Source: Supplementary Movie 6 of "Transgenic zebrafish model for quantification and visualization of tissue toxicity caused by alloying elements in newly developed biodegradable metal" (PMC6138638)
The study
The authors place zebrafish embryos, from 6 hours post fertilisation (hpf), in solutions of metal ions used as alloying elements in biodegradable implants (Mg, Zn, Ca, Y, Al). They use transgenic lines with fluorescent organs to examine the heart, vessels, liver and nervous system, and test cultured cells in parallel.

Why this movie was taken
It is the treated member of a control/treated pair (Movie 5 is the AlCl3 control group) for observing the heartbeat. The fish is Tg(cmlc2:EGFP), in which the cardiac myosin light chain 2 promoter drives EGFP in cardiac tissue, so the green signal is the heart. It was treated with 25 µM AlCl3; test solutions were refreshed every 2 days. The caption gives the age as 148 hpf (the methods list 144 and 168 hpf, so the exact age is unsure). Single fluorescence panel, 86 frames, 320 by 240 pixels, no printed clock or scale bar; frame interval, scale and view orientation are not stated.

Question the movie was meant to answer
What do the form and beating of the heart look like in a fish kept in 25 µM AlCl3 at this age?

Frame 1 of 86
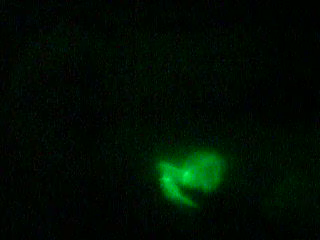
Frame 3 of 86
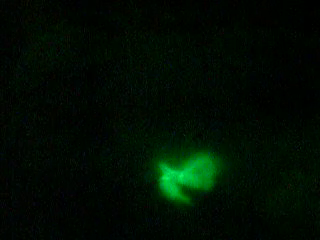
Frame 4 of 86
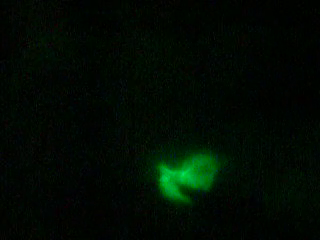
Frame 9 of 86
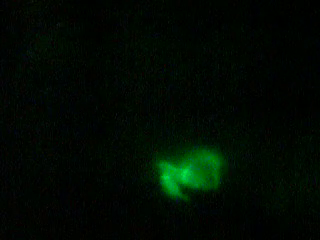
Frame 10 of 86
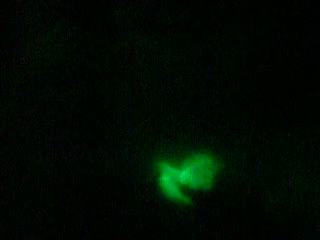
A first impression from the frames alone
Two-rhythm reading: a broad atrium may beat about every 7 frames while a ventricular limb follows a slower rhythm of about 10. Derived from the stroke frames in the notes: folding the twelve onsets on a period near 10.2 frames separates every large stroke (1, 2, 5, 8, 11, 12; phases about 9.6 to 3.0) from every small one (phases about 3.6 to 9.0). The period was chosen after seeing the data, and strokes alone fit an aliased modulation of about 23-24 frames equally well. Established knowledge: with atrioventricular block or dissociation, an atrium contracting onto a relaxed ventricle empties freely, while one contracting against a closed canal empties poorly. Inference: that would explain why the broad chamber shrinks most exactly when the limb widens, and why small strokes leave the limb narrow with a compact waist. The limb's one-to-one lengthening with each stroke could then be passive pulling, with its width reporting its own contraction. Three wide-narrow changes per two slower cycles would also fit a shifting 3:2 block. Jaw or gill rocking remains a strong competitor, and the limb's held shape between strokes is hard to fit to a free-running rhythm.

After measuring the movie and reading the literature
Two heart chambers beating at different rates
In the one filmed six-day fish kept in aluminium chloride, the broad heart chamber makes 12 strokes while the narrow lower part goes through about 8 slower cycles, which most likely means the two chambers are no longer beating one-to-one, although nearby jaw movement has not been excluded.

What this movie cannot test comes first: electrical activity by chamber, blood flow and a still jaw. It is one fish.

The heart has a broad dim chamber at upper right and a bright limb with an outflow spike at lower left, taken as atrium and ventricle from orientation and the same-age control (inference).

The observation holds. The strongest pixel pattern recurs every 10.5 frames and the next every 7.17. Removing the 7.17-frame beat leaves more than half the motion. The slow rhythm is stronger in limb and waist (38% against 19%), the fast one in the broad chamber (48% against 16%), though each is present in both. In 5 of 5 other movies one rhythm explains 94-96%, so method and encoding are not the cause.

The strokes sort cleanly. After 6 of 12 the waist dims and opens, and all six are small (2.5-4.4 px). After the other 6 it stays bright and closed, and all six are large (5.8-7.6 px). If bright means contracted, large strokes meet a closed ventricle. That reverses the first reader's mechanics, and the direction of blood is untested.

The best explanation is loss of one-to-one beating between chambers. Whether it is incomplete 3:2 block or free dissociation is undecided. Brightening times alternate (8.2, 12.9, 9.0, 12.3, 9.2), as 3:2 grouping predicts. But two free rhythms simply added give 9.6, 11.4, 9.5, 11.4, 9.6, so part of the alternation is cross-talk. Over the whole movie free rates fit better than fixed 3:2 (0.228 against 0.372); in frames 16-74 they tie. Strokes 9 and 81 break the pattern.

Jaw movement is the main rival. The limb changes width, patches move in different phases and pure addition fits worse. Yet the outflow spike moves mainly at the slow rate, the jaw is dark, and background tracking would miss small motion. A 23-24-frame modulation fits nearly as well (0.237), and slightly better in the second half, but its sidebands are very unequal.

The paper reports no heart deformities and a lower rate; its counts stop at 96 hpf and are not split by chamber. Figs 3-5 show no chamber rhythm. Drug-induced block in zebrafish is well known. Four aluminium searches found no such case. The earlier aluminium movie, at 72 hpf, is regular, so an effect of aluminium is not shown.

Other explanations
(a) Jaw or gill rocking, or squeezing, of a one-to-one heart: 0.22. FOR: age fits; outflow spike moves mostly at the slow rate (1.44 px vertical vs 0.29 px at the fast rate); the slow rhythm looks evenly clocked; the jaw is dark and background tracking would miss movement under about 2 px at eye and trunk. AGAINST: limb width changes (1.0 px of 17), patches differ in slow-rhythm phase, an additive model fits worse than one with interaction (0.416 vs 0.228, with one line fewer), absent from the one same-age control. Deforming squeeze is not excluded.
(b) Slow 23-24-frame modulation or stroke alternans of a one-to-one heart: 0.09. FOR: fits the whole movie nearly as well (0.237 vs 0.228) and slightly better in the second half (0.177 vs 0.183), because it uses nearly the same lines. AGAINST: very unequal sidebands in the limb (36% lower, 1.6% upper), the lower exceeding the 13% carrier.
(c) Camera, compression or splice artefact: 0.02. No duplicates, spatially structured, absent in 5 of 5 sister files.
Within the best explanation, incomplete block and free dissociation are about 0.33 and 0.34.

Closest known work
Nearest: PMC12785441 (opened), MDPV in 3 dpf zebrafish: 1:1 at 60 µM, 2:1 block from 120 µM, higher-degree block at 240-480 µM, by chamber-separate counts from video. Same: ventricle slower than atrium. Differs: acute drug, age, integer ratios.
PMC13665193 (opened): octodrine, 7 dpf, 2:1 and >2:1 at 250-350 µM; it classes A/V below 1.5 as 1:1, so a ratio of 1.44 would be missed.
PMC10126419 (opened): 2 dpf drug screen, slower ventricle and Mobitz II block.
PMC6243390 (opened): terfenadine in Cmlc2-GFP larvae, irregular beats and AV block.
PMC10969970 (opened): popdc1 mutants, 2:1 block in adult hearts.
Left as new: only the aluminium setting and the fractional ratio near 1.44-1.5, in one fish. Four aluminium searches returned no aluminium AV-conduction paper; open PMC titles and abstracts only.

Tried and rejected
Single rhythm: leaves 56% of variance here, 4-6% in 5 of 5 others. Rigid translation alone: rejected by width change and patch phases. Wenckebach-type grouping as an established claim: withdrawn, because an additive free-clock fit reproduces part of the alternation. Even clock on threshold crossings alone: residuals up to 1.5 frames, so equal spacing is not established either. Background motion: no signal, but injected motion shows poor sensitivity at eye and trunk. Left-area segmentation: dominated by the fast rhythm (29.8 vs 8.0 px amplitude), which goes against a purely slow limb. Control atrial area in a fixed box missed beats. A simulated clock filled only by strokes was too crude to use.

